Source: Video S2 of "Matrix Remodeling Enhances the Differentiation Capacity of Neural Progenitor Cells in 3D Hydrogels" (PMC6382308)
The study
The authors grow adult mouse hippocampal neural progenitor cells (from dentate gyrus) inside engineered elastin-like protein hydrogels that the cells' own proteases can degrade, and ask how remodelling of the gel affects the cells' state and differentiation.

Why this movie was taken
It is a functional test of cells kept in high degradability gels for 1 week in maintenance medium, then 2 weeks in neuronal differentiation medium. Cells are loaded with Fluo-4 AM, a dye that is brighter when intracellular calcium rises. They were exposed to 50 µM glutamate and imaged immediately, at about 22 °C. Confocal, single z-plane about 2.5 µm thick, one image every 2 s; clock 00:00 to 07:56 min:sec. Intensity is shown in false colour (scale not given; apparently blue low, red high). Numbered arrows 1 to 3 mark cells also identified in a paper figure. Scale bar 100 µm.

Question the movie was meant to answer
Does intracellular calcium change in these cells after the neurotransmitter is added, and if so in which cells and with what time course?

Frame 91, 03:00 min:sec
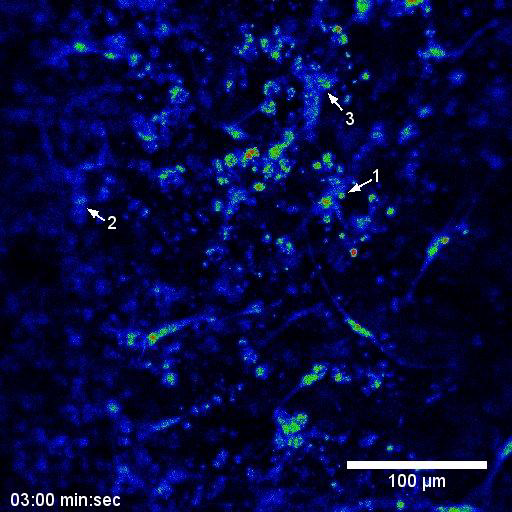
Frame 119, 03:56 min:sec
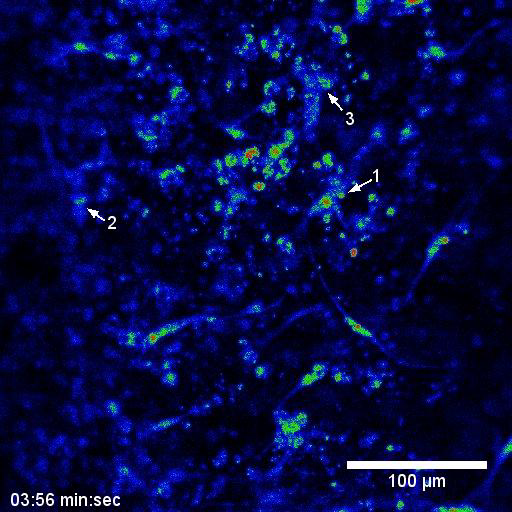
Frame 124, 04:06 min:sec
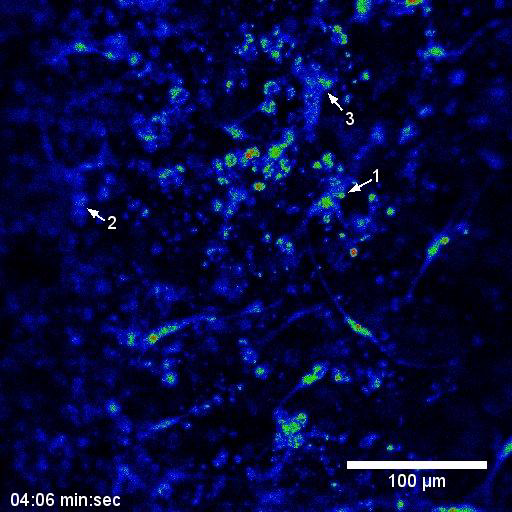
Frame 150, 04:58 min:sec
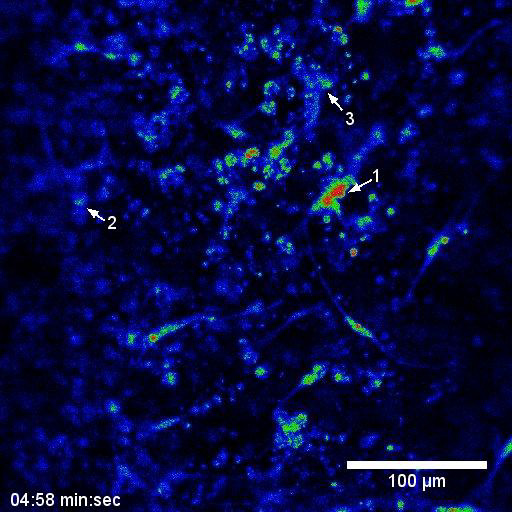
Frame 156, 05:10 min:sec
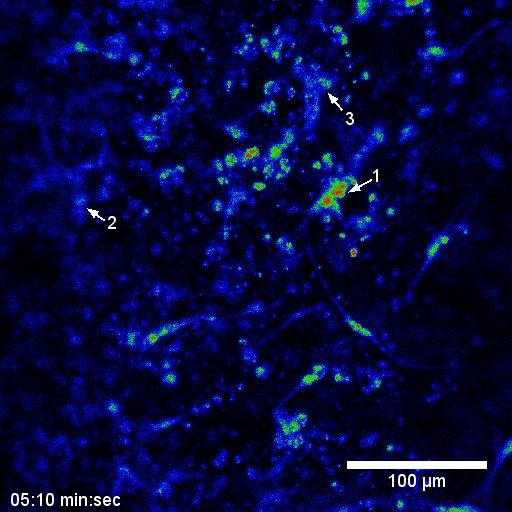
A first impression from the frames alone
A one-minute local calcium plateau at a process base precedes cell-wide ignition of cell 1. Seen in frames: Fluo-4 rises at the lower flank near 03:30 and stays confined there for about a minute. It climbs in steps to its peak at 04:32 to 04:36, then jumps across the core and the part at the arrow at 04:34 to 04:44. The close-ups from 03:50 to 04:18 show the raised flank tapering into a process. Established: calcium and IP3 jointly sensitise ER release channels, so a local build-up can cross a threshold. Inference: the process or its base is the initiation site and gates a global event. This would also explain why the largest response comes minutes after addition. A second, overlapping cell at the flank that fires first is an alternative.

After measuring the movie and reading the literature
A local calcium rise precedes one cell's wave
In one cell of one movie, taken after glutamate was added, a small corner of the cell switched to raised calcium and stayed mostly confined there for about a minute before a slow calcium wave spread from that corner across the cell; whether the corner caused the wave was not tested.

What could not be tested comes first. There is one event, no membrane label and no drug, so cause and mechanism are open. Of 14 larger local events that could be tested in three movies, only this one had an earlier local step nearby, and shuffling the times of small steps gives such a pairing with probability 0.17.

What is seen is clear. Cell 1 is quiet for three and a half minutes after imaging begins. At 03:32 (frame 107) a patch of about 50 µm² at its lower left corner, where a process leaves, jumps up within one two-second frame and stays up. Over the next minute it climbs further. At about 04:30 it rises again and a front leaves it: core at 277 s, arrow part at 280 s, upper end at 283 s, about 2.7 µm/s, and a structure 67 µm away at 298 s. The patch later returns to its starting level. There is no drift, raw colour channels show the step, and control places are flat. Amplitudes are approximate because the colour table was set by eye; timings do not depend on it.

A closer test narrowed the first reader's wording. The plateau is mostly, not wholly, confined. The soma creeps up by about 4 to 6 units while the patch is up by 27 to 35, and the signal has a tail towards the soma but not away from it. This fits a patch connected with the soma, and also fits a gradual build-up that the flank shows first. The thin process beyond the patch is not clearly active. The plateau does not explain the late response, since the patch itself waits 212 s.

So the patch is probably the starting site within cell 1 (about 65%); that it triggered the wave by a threshold is inference (about 40%). The main rival is a separate neurite or cell over the flank. The star-like outline speaks against it; a MAP2 strand near the cell in Figure 4B leaves it open.

The event was not found in the GABA movie or in the movie without transmitter. Cell 3 has a weaker foot shared by soma and patch.

The paper plots cell 1 as one trace, flat until about 270-280 s, with images on either side of the plateau; text and supplement do not mention it. The nearest work is in astrocytes, where calcium starts in processes and takes over the cell above a threshold, with leads of seconds. What remains new is one cell with a lead of a minute: a lead to follow, not a mechanism.

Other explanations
1. A separate overlapping cell or neurite at the flank fires first, with or without triggering cell 1 (about 28%). For: crowded gel, single 2.5 µm plane, sharp outer edge, decay times differ (tip 63 s, flank 39 s, arrow part 56 s), onward spread beyond cell 1, and the MAP2 panel for cell 1 in Figure 4B shows a strand running to the lower left near the arrow, which may be its own process or another's (registration unknown). Against: one-sided tail to the soma, continuous star shape.
2. Gradual cell-wide build-up with the thin flank showing it first (may overlap with the best reading). For: soma creep. Against: the flank starts as a one-frame step while the arrow part is at 0.2 (SE 0.8) in frames 107-118.
3. Chance pairing of an independent local event. For: shuffle 0.17, and 28 small local steps exist in the three movies including S3. Against: the patch rises again and leads the front. A different null, random sites and times, reached this size in 1 of 400 draws, but the case was chosen after seeing it.
4. Movement into the plane or drift (about 3%): no drift, return to baseline, further rises locked to the wave.
5. Colour-table or compression artefact (about 2%): raw channels show the step, controls flat.
6. Light spill from the core: excluded for the patch, which rises first.

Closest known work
Nearest: PMC11649242 (opened, passages). Astrocytes in mouse cortex: calcium starts in the arborization about 2 s before the soma and becomes cell-wide when more than about 23% of the arborization is active; type 2 IP3 receptors needed. Same: local start, then whole cell. Different: identified astrocytes in vivo, about 1,000 responses, seconds of lead.
PMC11089000 (opened, passages): hippocampal astrocytes, spread from processes to soma, some events fade before the soma. Different: in vivo, seconds.
PMC7253181 (opened, passages): puffs in the rising phase of IP3-evoked global signals in HEK cells. Different: brief puffs.
Not opened beyond title and opening: PMC5640625 (astrocyte waves between cells), PMC2655299 (connexins in hippocampal progenitors); PMC7333232 (glutamate-evoked calcium in hippocampal neurons); PMC7084234 (GABA and calcium in newborn granule cells).
Left as new: one cell from adult hippocampal progenitors in a gel, with a lead of about 60 s and a stepwise rise.

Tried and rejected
Strict confinement: rejected, soma creep found. Activity of the thin process beyond the patch: no clear rise. Plateau as explanation of the late response: rejected, patch starts at 212 s. Repeat in other events: 1 of 14. Statistical link from timing alone: not supported, shuffle 0.17. A first event finder counted bleaching as events in S1 and was dropped; a second joined pixels of similar timing and could not show leads. Pre-rise hits other than cell 1 were not repeats: (372,220) had cell 1 in its window, and S1 (270,258) is a slow ramp of a soma edge and S1 cell 3 a slow ramp in place. Spread beyond cell 1 is seen as ordered timing only; gap junctions or released ATP untested.

